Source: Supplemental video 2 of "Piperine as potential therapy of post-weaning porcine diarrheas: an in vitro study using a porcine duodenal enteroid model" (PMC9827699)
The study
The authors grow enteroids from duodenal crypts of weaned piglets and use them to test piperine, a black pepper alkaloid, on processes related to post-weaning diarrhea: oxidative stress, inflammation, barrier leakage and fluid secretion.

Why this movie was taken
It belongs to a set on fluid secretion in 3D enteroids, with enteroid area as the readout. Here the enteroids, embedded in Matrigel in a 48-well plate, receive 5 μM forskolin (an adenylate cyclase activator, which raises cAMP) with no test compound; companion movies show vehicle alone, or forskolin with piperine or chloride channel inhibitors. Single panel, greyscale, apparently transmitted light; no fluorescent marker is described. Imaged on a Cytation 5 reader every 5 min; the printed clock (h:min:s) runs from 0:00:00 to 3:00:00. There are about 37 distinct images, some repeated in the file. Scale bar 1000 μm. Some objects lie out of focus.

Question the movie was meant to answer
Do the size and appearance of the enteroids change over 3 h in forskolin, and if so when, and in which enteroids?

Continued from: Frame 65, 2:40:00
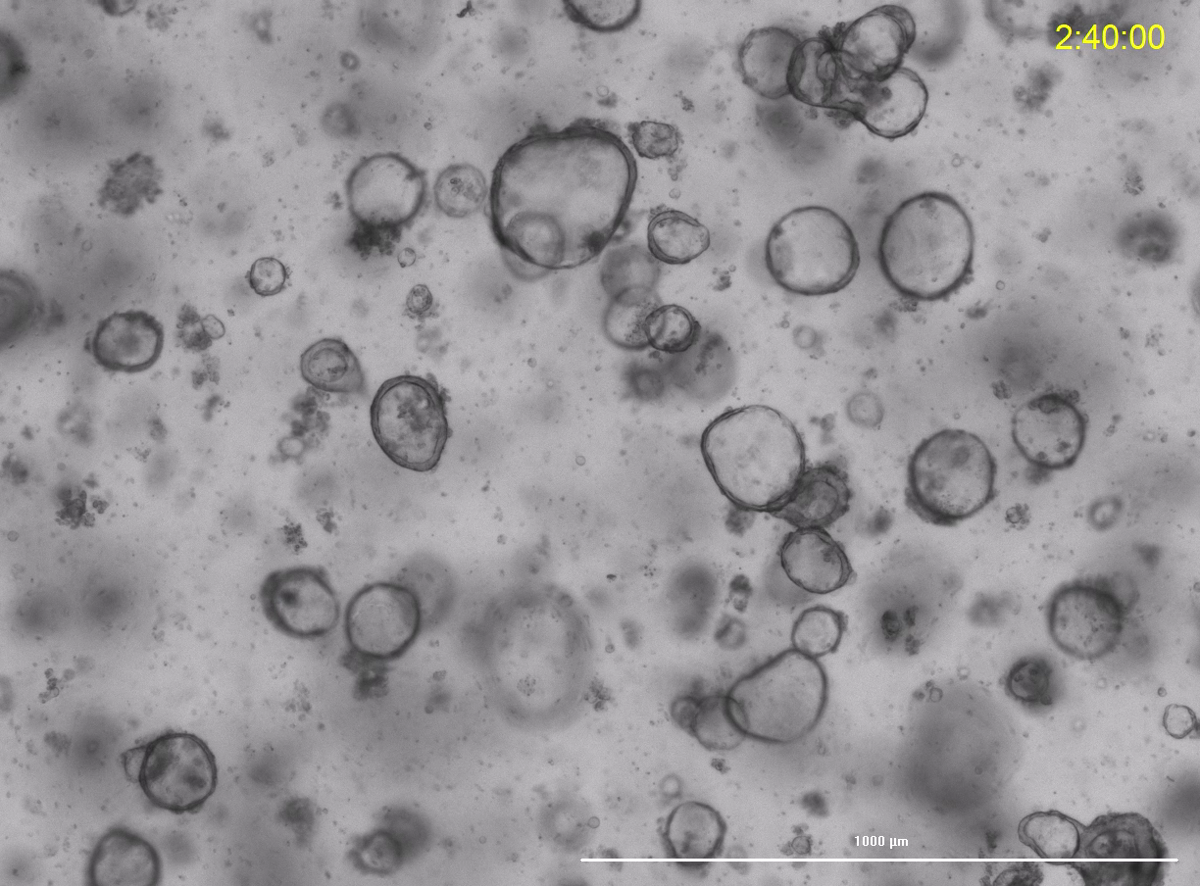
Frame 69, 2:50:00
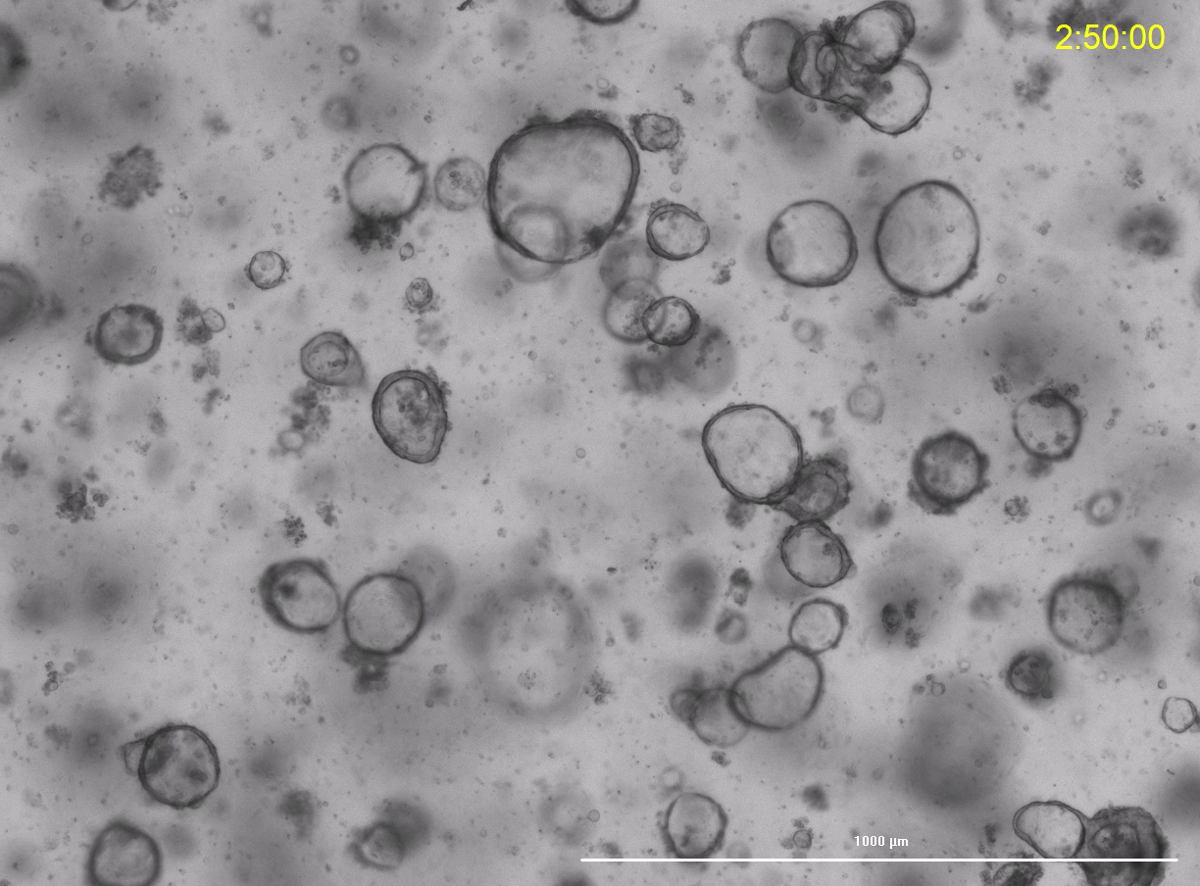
The enteroids keep secreting near three hours while different ones release fluid. By 2:45, a round enteroid with dark luminal bodies and surface clumps, which had been filling steadily since losing fluid around 1:40, abruptly loses roughly half its volume. Its wall thickens sharply, as expected if stretched cells recoil, and it stays near that size at 2:50. The wedge-shaped one loses fluid over both steps, from about 170 × 157 to 156 × 140 µm, with one side bowing inward again. It turns at about the size of its first peak and above the 155 × 147 µm at which it lost fluid at 1:45, so its release point also varies.

A smooth cyst shrinks from about 172 to 155 µm with a folded wall by 2:45, then regains about 166 µm, again favouring a short leak that reseals. The largest smooth cyst refills steadily to about 175 × 195 µm after its earlier drop, and the largest sac widens to about 253 µm. The pear-shaped one, at about 123 × 155 µm, has not begun to refill, so its inflow and loss may be nearly balanced.

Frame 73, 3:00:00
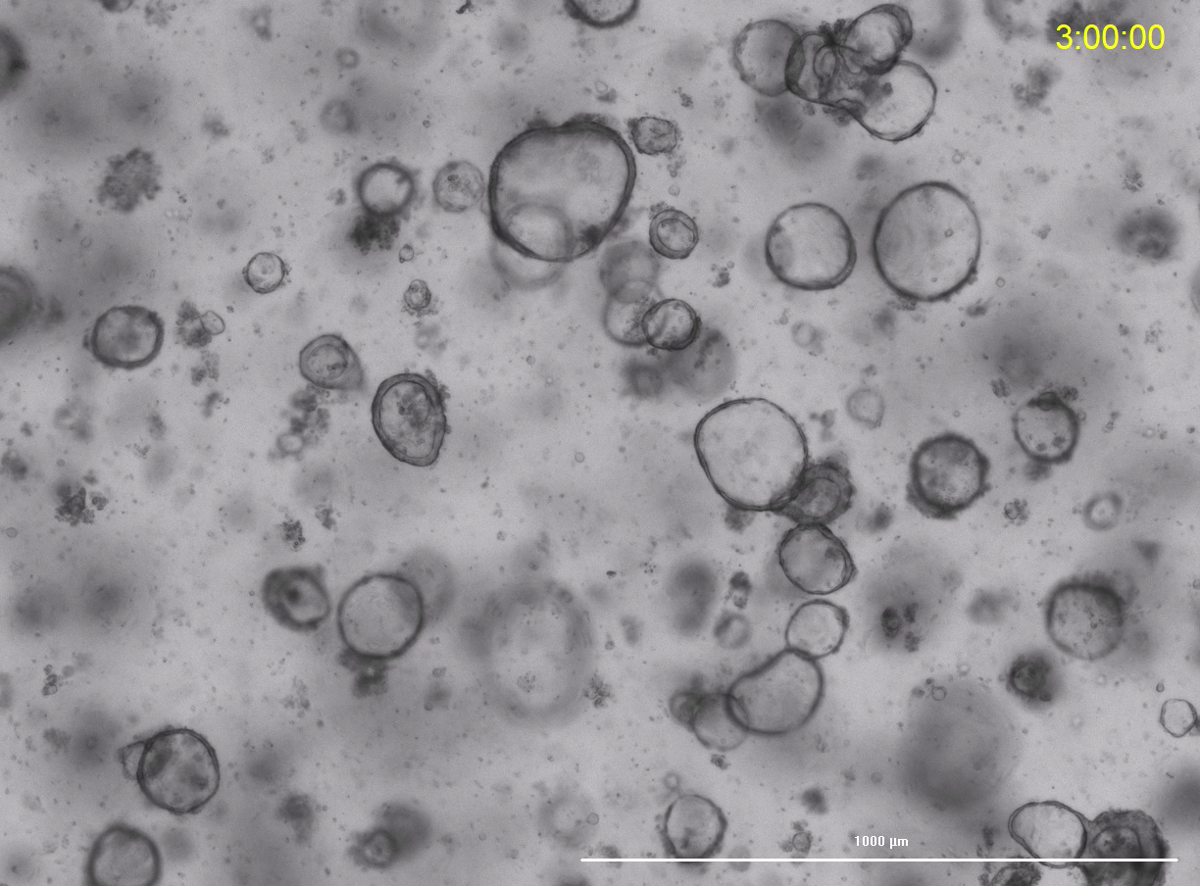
The enteroids end the three hours still filling and venting out of step. One attached to a dark clump empties from about 137 to 90–95 µm by 2:55, losing roughly 70% of its volume as its wall thickens, then barely refills. Its earlier losses began at smaller sizes, about 118 µm at 35 min and about 130 µm near 2:05, so this epithelium does seem to have become able to hold more. A small one beside the largest sac drops from about 105 to 84 µm over the same step; another, with a dark luminal body, holds until 2:55, then falls to about 110 µm. Brief breaches followed by recoil remain the likeliest cause.

The smooth cyst that leaked near 172 µm now swells from about 168 to 187 µm, gaining roughly 40% in volume, only about back to its first peak at 35 min. The largest smooth cyst refills until 2:55 and then pauses, while the largest sac shrinks slightly and dents. The pear-shaped one still does not refill, so its secretion may be weaker or its leak persistent.

Secretory drive therefore probably lasts to 3 h in many enteroids, but area increasingly reports leakage and wall mechanics too.

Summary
These enteroids are sacs of pig duodenal epithelium that trap what they secrete. Forskolin raises cAMP, which in intestinal epithelium generally opens CFTR; chloride, sodium and water then enter the lumen. Nothing swelled visibly by 0:05. Lumens opened by 0:10 and outer walls followed by 0:15, as tall cells probably flattened and slack epithelium unfolded. Swelling dominated until about 0:35, when some enteroids began losing fluid. From then to 3:00, individual enteroids filled over tens of minutes, emptied partly, often within 5–10 minutes, and usually refilled. Walls thinned during filling and thickened after loss, as stretched cells would on recoil. Brief leakage through junctions or small tears is the likeliest outflow, though no opening was resolved; other porcine spheroids stimulated with guanylin also burst and swell again (PMC8235647). Refilling suggests secretion persisted in many enteroids. At 3:00 the double-contoured enteroid, which later became a smooth cyst, was about 185–190 µm wide, from 110 µm at the start, but it had already reached about that size at 0:35. Several ragged clusters never opened a lumen.

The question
The movie answers this clearly for timing and appearance, and partly for which enteroids respond. Intact and some rough-edged enteroids enlarge, round up and gain clear lumens between 0:05 and 0:45; the 0:00 and 0:35 frames show it best, because several have already emptied by 0:45. Later size is not a steady plateau: 1:45, 2:25 and 3:00 catch neighbours at different stages of filling and loss. Nearly all of about twenty followed enteroids lost fluid at least once, with first losses spread from about 0:40 to well past 1:30; one rough-edged, poorly focused enteroid grew steadily from about 90 to 135 µm with no loss seen. Several ragged clusters stay compact throughout, and some small pale cysts barely change early; enteroids outside the focal plane cannot be judged. This movie alone cannot show cause. In the vehicle companion five followed enteroids changed by less than about 15% in diameter over 3 h, with no rapid swelling or venting; one small out-of-focus sphere enlarged slowly. That supports forskolin as the trigger, though these are single fields. CFTR's share is not settled: with GlyH-101 swelling starts later, but with CFTRinh-172 enteroids swell and vent on nearly the same schedule as here. Neither inhibitor is specific for CFTR (PMC9849171).

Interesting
1. Enteroids vent and refill out of step, and they also do so in the CFTRinh-172 and GlyH-101 companions. This suggests local, reversible barrier failure, so late area would underestimate secretion. I am confident of the cycles, moderately of leakage. Dextran in the medium or lumen, imaged every few seconds with labelled ZO-1, could locate openings and separate leakage from reabsorption.

2. Venting size is only loosely fixed. Many enteroids release again within about 10–15% of the diameter of their first peak: the round cyst from about 160, 144 and 150 µm, the pear-shaped one three times from about 145 × 180 µm and then from smaller. Apparent rises in the double-contoured and wedge-shaped enteroids are mostly returns to their first peaks; the enteroid attached to a dark clump rises more clearly, from about 118 to 138 µm. A tension limit that varies with junctions or a changing weak spot would fit; confidence is low to moderate. Pressure measurement and myosin inhibition could test this.

3. Ragged appearance predicts response poorly: some such enteroids open lumens, others never do. Barrier integrity or CFTR level may decide. I am confident of the difference, not its cause. Viability dye, dextran exclusion and CFTR staining of tracked enteroids could tell.

